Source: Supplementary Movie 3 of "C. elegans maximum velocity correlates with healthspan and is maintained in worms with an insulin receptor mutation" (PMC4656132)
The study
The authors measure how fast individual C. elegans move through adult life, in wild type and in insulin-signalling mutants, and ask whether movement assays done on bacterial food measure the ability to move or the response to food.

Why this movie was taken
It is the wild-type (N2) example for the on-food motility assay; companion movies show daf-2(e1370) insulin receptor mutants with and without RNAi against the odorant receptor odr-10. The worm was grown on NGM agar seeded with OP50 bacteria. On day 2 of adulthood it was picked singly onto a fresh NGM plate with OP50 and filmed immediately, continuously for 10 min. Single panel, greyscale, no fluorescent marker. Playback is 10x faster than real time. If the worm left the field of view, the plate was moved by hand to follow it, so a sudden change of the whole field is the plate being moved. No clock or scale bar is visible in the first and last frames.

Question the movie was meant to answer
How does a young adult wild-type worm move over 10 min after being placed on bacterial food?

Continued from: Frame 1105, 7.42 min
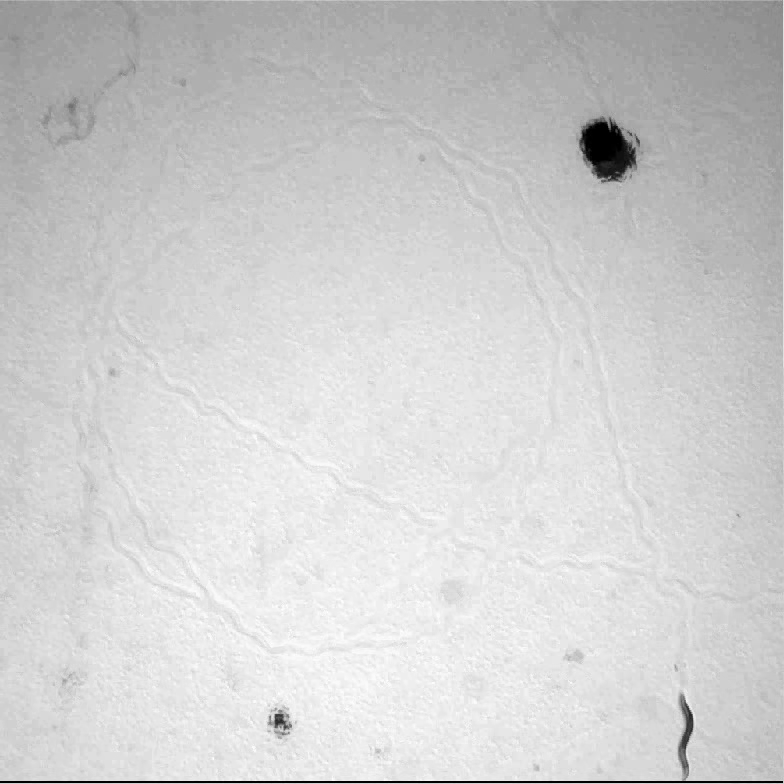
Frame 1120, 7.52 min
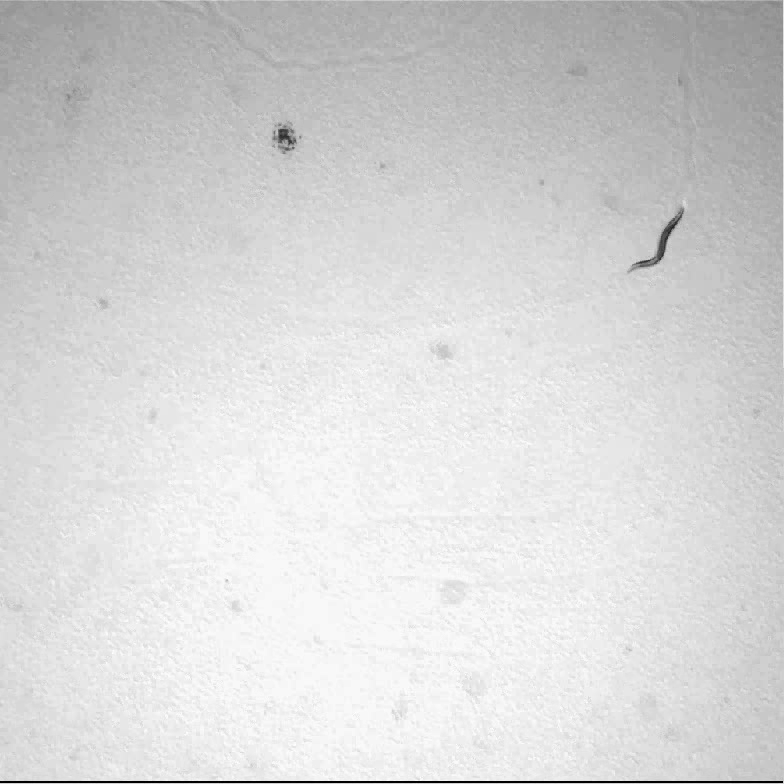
The worm resumes circling, so the outward excursion was a brief detour rather than the end of its steering bias. Measured against fixed marks on the agar, head and tail each advance about one body length in 6 s, near 0.18 per second, so the pace is unchanged after seven and a half minutes on food.

The head swings inward, briefly back outward, then is bent inward again in the last few seconds, although a short outward stroke could be missed there. The trunk follows, and the body axis turns up to 40° toward the loop's inside, part of which may be the phase of the body wave. Head motor neurons are probably making unequal strokes, each passed backward as an ordinary crawling bend. No old groove lies in the worm's path, which favours internal steering.

The plate was moved at the start, yet no reversal or speed-up follows. That weakens my suggestion that plate vibration drove the faster run near 2.46 min, though sensitivity to vibration may since have habituated.

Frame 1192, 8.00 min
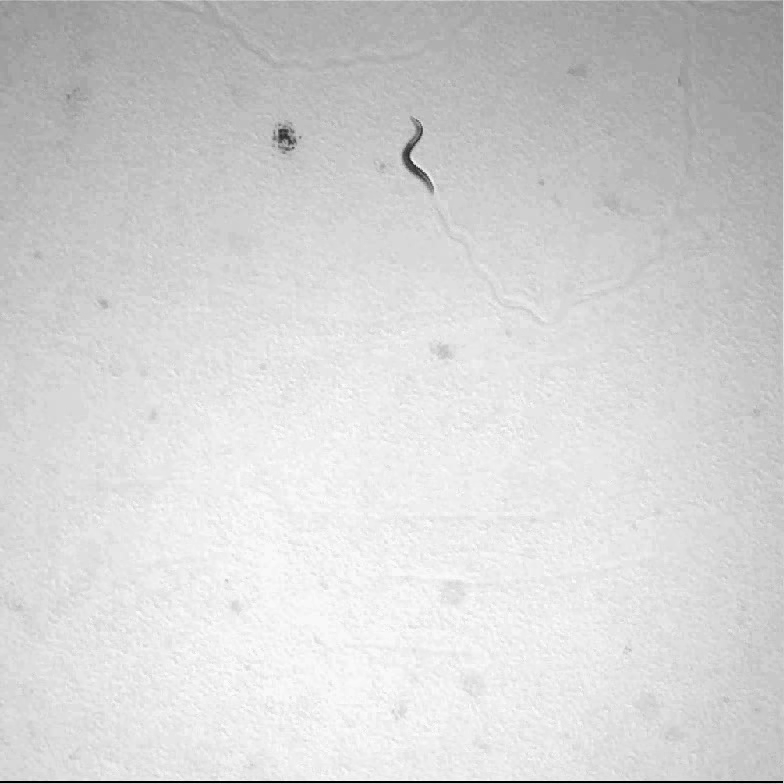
The worm makes a second sharp turn without stopping its roaming: it slows going into the turn, then speeds up coming out. It covers nearly four body lengths in 29 s, falling from about 0.13 per second to 0.08-0.09 around the turn, then reaching 0.18 before easing to about 0.13. This brief dip is not the start of dwelling.

The head first bends outward, then swings back inward so the body forms an open U near 7.76 min. The tail follows around the same corner, turning the path by about 80° to its usual side. Neither an omega fold nor a track spur appears, though a very short reversal could be missed. Head motor neurons probably followed one strong outward stroke with a deeper inward one, and the trunk passed that bend backward as an ordinary wave.

The slowing begins while the head is bent outward, so my link between lulls and inward strokes was too narrow; deep steering bends of either sign may cost speed. No old groove marks the corner, again favouring internal steering.

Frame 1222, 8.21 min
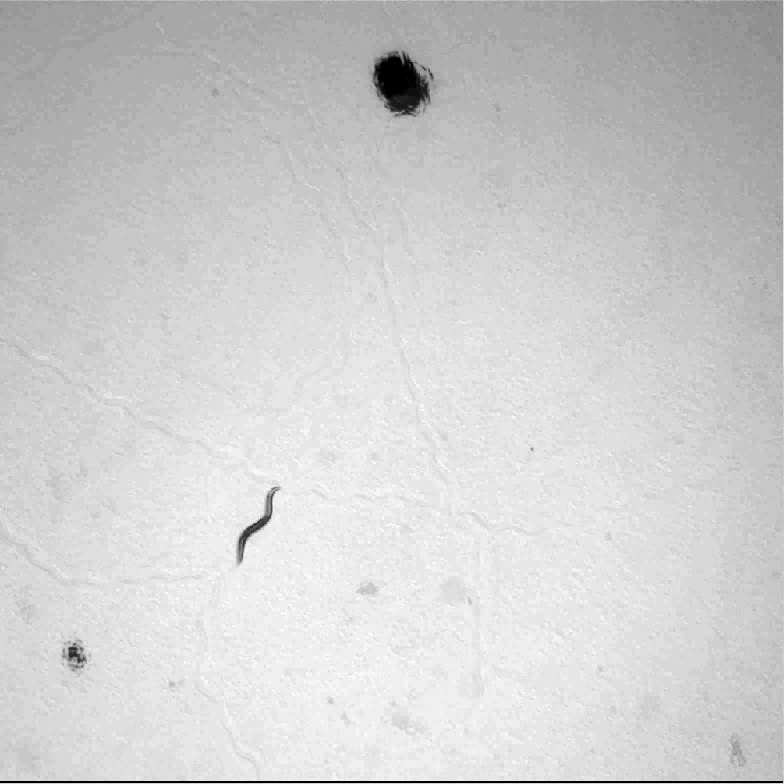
The worm keeps roaming forward and bends back into its loop. It covers nearly two body lengths in 12-13 s, averaging about 0.15 per second with no lasting slowing. Its body axis turns about 40° to the usual side, and the large dark object returns to view.

Pace falls to roughly half near 8.07 min, when the head points outward and the trunk is nearly straight. The head then hooks deeply inward, the trunk follows, and pace rises to about 0.2 per second. My suggestion that deep steering bends cost speed therefore looks too simple. Forward drive probably fluctuates partly independently of bend depth, perhaps dipping as the head changes sides.

Near 8.17 min the worm meets its own older arc at a shallow angle, about 25°, and runs back along it in the opposite direction for most of a body length. The groove may be helping to guide it here, although the inward hook had already begun on open lawn and chance overlap is possible. The plate is moved during the last few seconds, and no reversal follows; the slightly faster last 2 s could be arousal or ordinary fluctuation. The head now reaches a second older track, and whether that groove captures it is not yet clear.

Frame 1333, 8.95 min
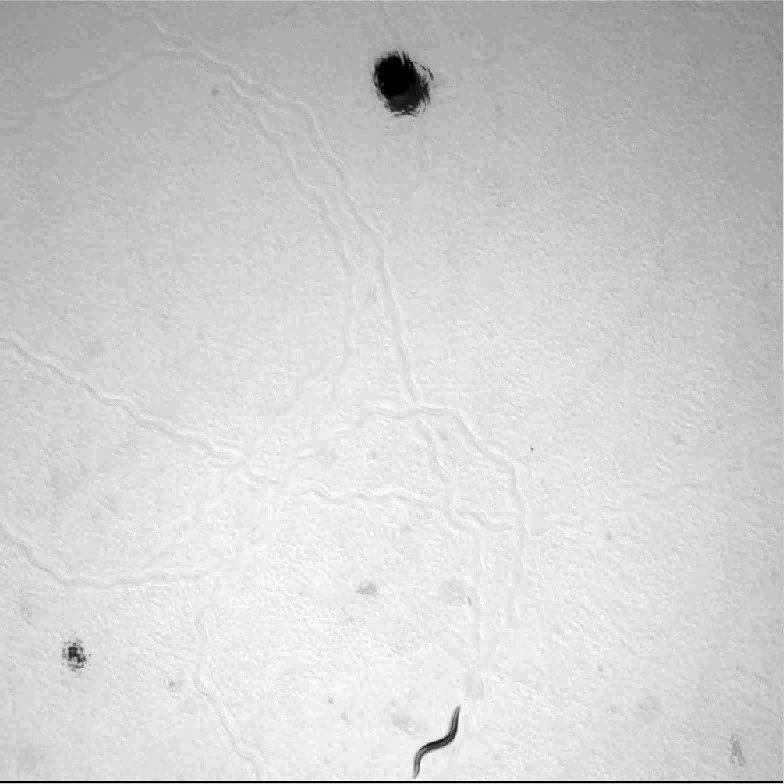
The worm keeps roaming and completes another half-turn of its loop, reversing its heading by about 180° to the usual side without a visible reversal or omega bend. It covers about 6.5 body lengths in 44 s, averaging 0.15 per second, so nearly nine minutes on food have not produced lasting dwelling.

Pace starts near 0.2 per second, falls to about 0.11 as the head hooks inward midway round, then recovers to about 0.15. The quick start could be arousal after the plate moves, but it fades within seconds, and the plate now stays still while the circling continues.

Turning is spread over several body waves, then nearly stops in the last 7 s. Head motor neurons probably supply a fluctuating inward bias while the trunk wave runs normally.

The worm leaves the older arc it had been overlapping. It crosses the track just reached by its head twice and its own 7.1 min track once, all steeply, without being captured. Near 8.85 min it meets another near-vertical track of its own at only about 20° and crosses it without turning to follow. A shallow meeting is therefore not enough by itself to capture the worm, which again favours internal steering here.

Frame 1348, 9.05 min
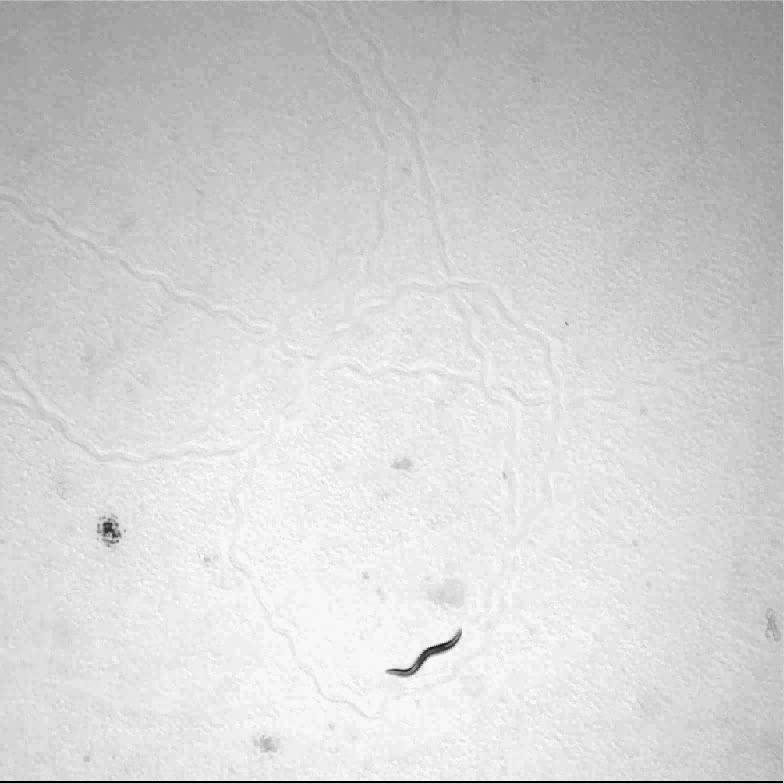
The worm resumes curving into its loop at an easy pace, so the straight stretch before this was only a pause in its steering. Measured against fixed marks on the agar, head and tail each advance about 0.7 body lengths in 6 s, near 0.12 per second. That is slightly below its recent average but within its earlier range, and too brief to call dwelling.

The head swings inward, then outward, then inward again. The body axis turns inward, eases back slightly, then ends about 30° further toward the usual side, though part of this is probably the phase of the body wave. This fits unequal head strokes passed backward during ordinary forward crawling.

The plate is moved at the start without a visible reversal or speed-up, further weakening vibration as the cause of earlier quick spells, although habituation remains possible. The worm is now running just inside the arc of an older track, probably its own, without having joined it.

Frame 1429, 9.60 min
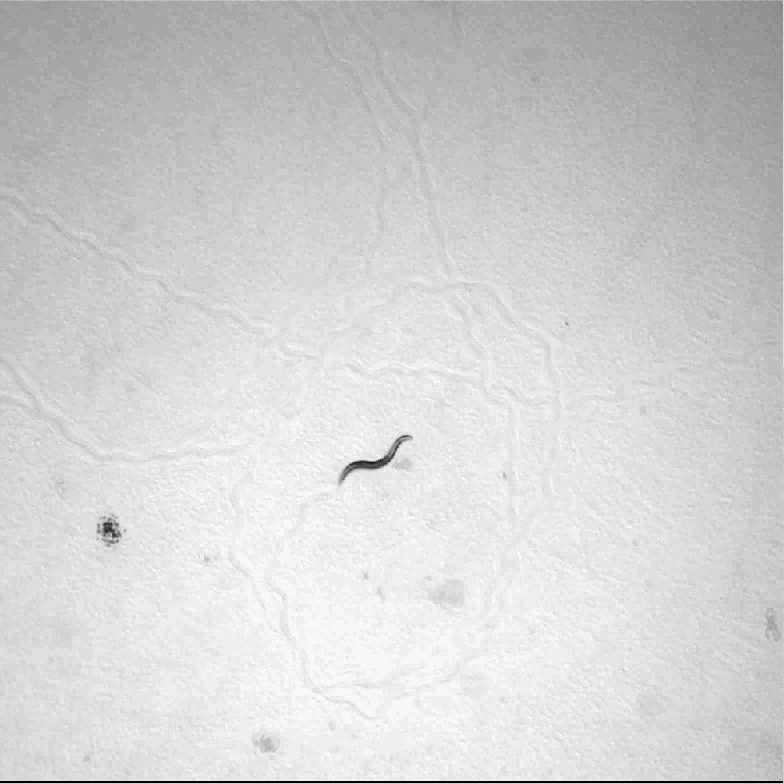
The worm keeps roaming, turning by about 175° to its usual side into a tighter loop, with no reversal or omega bend visible. It covers about four body lengths in 33 s, averaging 0.13 per second. Pace slips to about 0.1 through the sharpest part of the turn, then climbs to about 0.17, so this slowing is again not dwelling.

The head reaches an older track near 9.14 min. A deep bend follows, and the trunk lies along that groove for nearly a body length. A groove may therefore have helped redirect the body here, so my recent emphasis on internal steering alone was too strong, although a coincident head bend is possible.

Near 9.33 min the head hooks inward, and the trunk leaves the groove and curves on across open lawn. Head motor neurons therefore probably still supply the inward bias. The plate stays still throughout, so the recovery in pace needs no vibration, and its smooth travelling wave argues against fatigue.

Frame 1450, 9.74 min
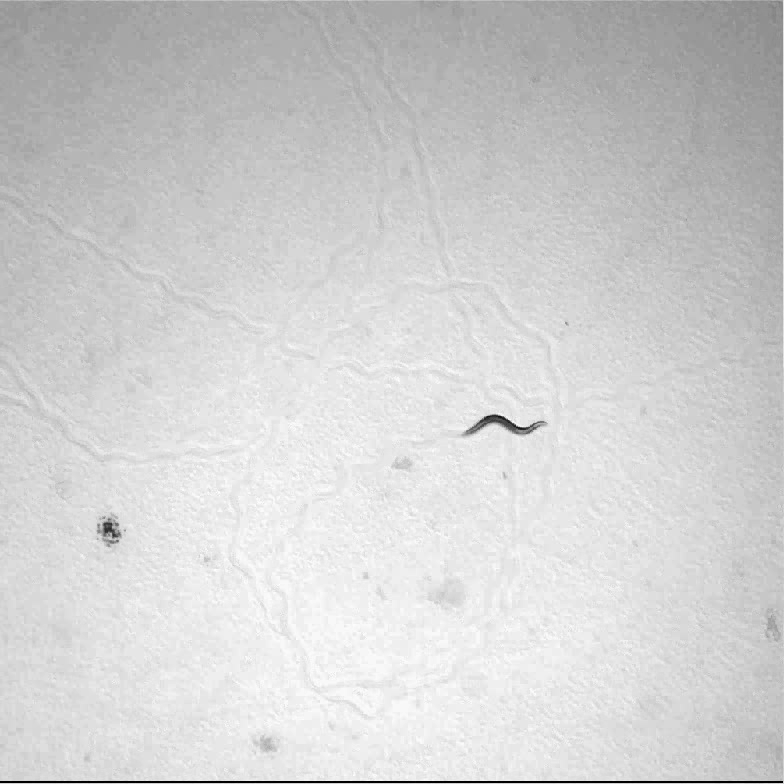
The worm is still roaming, now opening out of its tight turn into a straighter run across the inside of its loop. Head and tail each advance about 1.5 body lengths in 8 s, near 0.17 per second, so the recovered pace holds. After almost ten minutes on food the worm still shows no lasting slowing. That fits spontaneous roaming, but the whole recording lies within the period after transfer when handling could still be raising its activity.

The head alternates inward and outward strokes, and the trunk carries each bend backward with the tail close to the head's path. The body axis ends about 25° further toward the usual side, partly because of wave phase. Head motor neurons are therefore probably making nearly balanced strokes, with the inward bias weakened but not reversed.

The worm crosses one older near-vertical track steeply without following it, as expected if grooves guide mainly at shallow angles. Its head is now approaching the next one, and whether it will turn there is not yet visible.

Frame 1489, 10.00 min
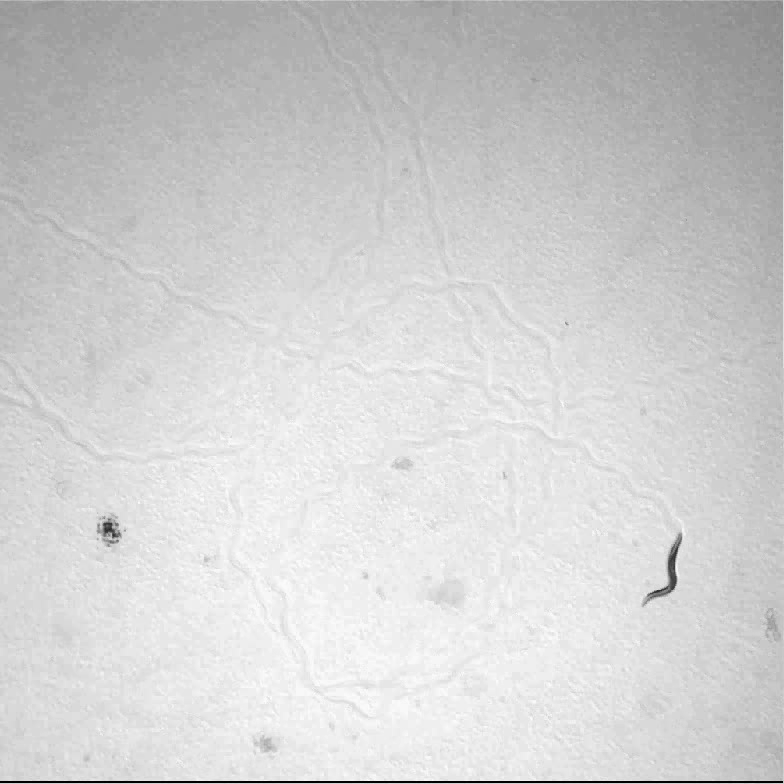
The worm ends the movie still roaming, curving back toward its usual side after the brief straighter run. It covers nearly three body lengths in about 16 s, holding near 0.2 per second until about 9.9 min and easing to about 0.15 as it turns.

The body axis turns by about 125°, partly because of wave phase. Turning is gradual at first, then steepens in the last 5 s as the head hooks inward and the trunk follows. The worm crosses the next near-vertical track without turning along it, and makes its sharpest bend on open lawn with the plate still. Head motor neurons are therefore probably restoring the inward bias without groove or vibration cues.

Over ten minutes on food, this worm mostly roams forward with a fluctuating one-sided bias, interrupted by one short reversal near 1.5 min and a few brief stops, without visible fatigue or lasting dwelling. Prolonged arousal from picking cannot be excluded. One on-food recording cannot separate its response to food from its maximum movement capacity.

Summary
The worm crawls by passing alternating muscle bends from head to tail, while head motor neurons set its course and command interneurons choose forward or reverse. In other work, food acts on this circuit through dopamine, serotonin and odour sensing. This worm ran forward from the first minute (about 0.2 body lengths per second). Near 1.5 min it backed up about 0.4 body lengths in under 3 s, and near 1.7 min it almost stopped. It briefly reached 0.3 or more near 2.4-2.5 min and crossed the dark object near 3 min without backing off. Afterwards it roamed mostly at 0.1-0.2, with near-stops of 2-3 s near 4.57 and 5.33 min. It turned repeatedly to one side, about five full turns in all, and had closed a loop by 5.75 min. A straight detour at 7.1-7.4 min and a sharp corner near 7.76 min interrupted the gentler curving. It was still circling at 10 min. Every dip recovered, and no omega fold or lasting dwelling appeared. The head probably supplied a fluctuating turning bias on top of a steady body wave.

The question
This worm roams forward for nearly the full 10 min after transfer, in one-sided loops. Its pace is highest in the first minute (about 0.23) and then holds near 0.16 to the end. The wavy tracks at 6.81 and 10.00 min show its looping path, and the S-shaped posture at 0.00, 8.21 and 10.00 min shows an intact crawling wave. The companion daf-2 worm starts at about 0.15 but falls to about 0.01 from the fourth minute, whereas the daf-2 worm on odr-10 RNAi stays near 0.1-0.14. The assay can therefore show settling, and this wild-type worm did not settle. These are single animals. Contact with food is taken from the protocol, because no lawn edge can be identified with certainty and pumping is not visible. Handling arousal may persist; other work discards the first 10 min after transfer (PMC2762077). Without an off-food comparison the movie cannot separate the ability to move from the response to food.

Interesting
1. The worm circles mostly to one side for ten minutes. A dorsal-ventral imbalance in head bending could do this: in other work, losing the SMDD head neurons causes ventral circling (PMC6010301). Plate gradients could also contribute, and the odr-10 RNAi companion leaves a loop too. I am confident of the circling, not its cause. Vulva position would identify the inner side; repeated trials, and SMB or SMD calcium imaging and silencing, would test the source.

2. The worm crosses steep tracks but sometimes overlaps those met at shallow angles (near 5.75, 8.2 and 9.2 min). Near 8.85 min it crosses one at about 20° without following it. Grooves may guide it mechanically, but chance overlap is plausible, so confidence is low. Grooves moulded in clean agar, met at controlled angles, would separate shape from chemical cues.

3. The worm makes only one clear reversal in ten minutes, although its pace dips often, and none follows a plate movement within 15 s. Forward drive may fluctuate while reversal is mostly suppressed during roaming. Confidence is moderate for the behaviour, low for the mechanism. Calcium imaging of AVB and AVA, with calibrated taps and undisturbed controls, would test this.

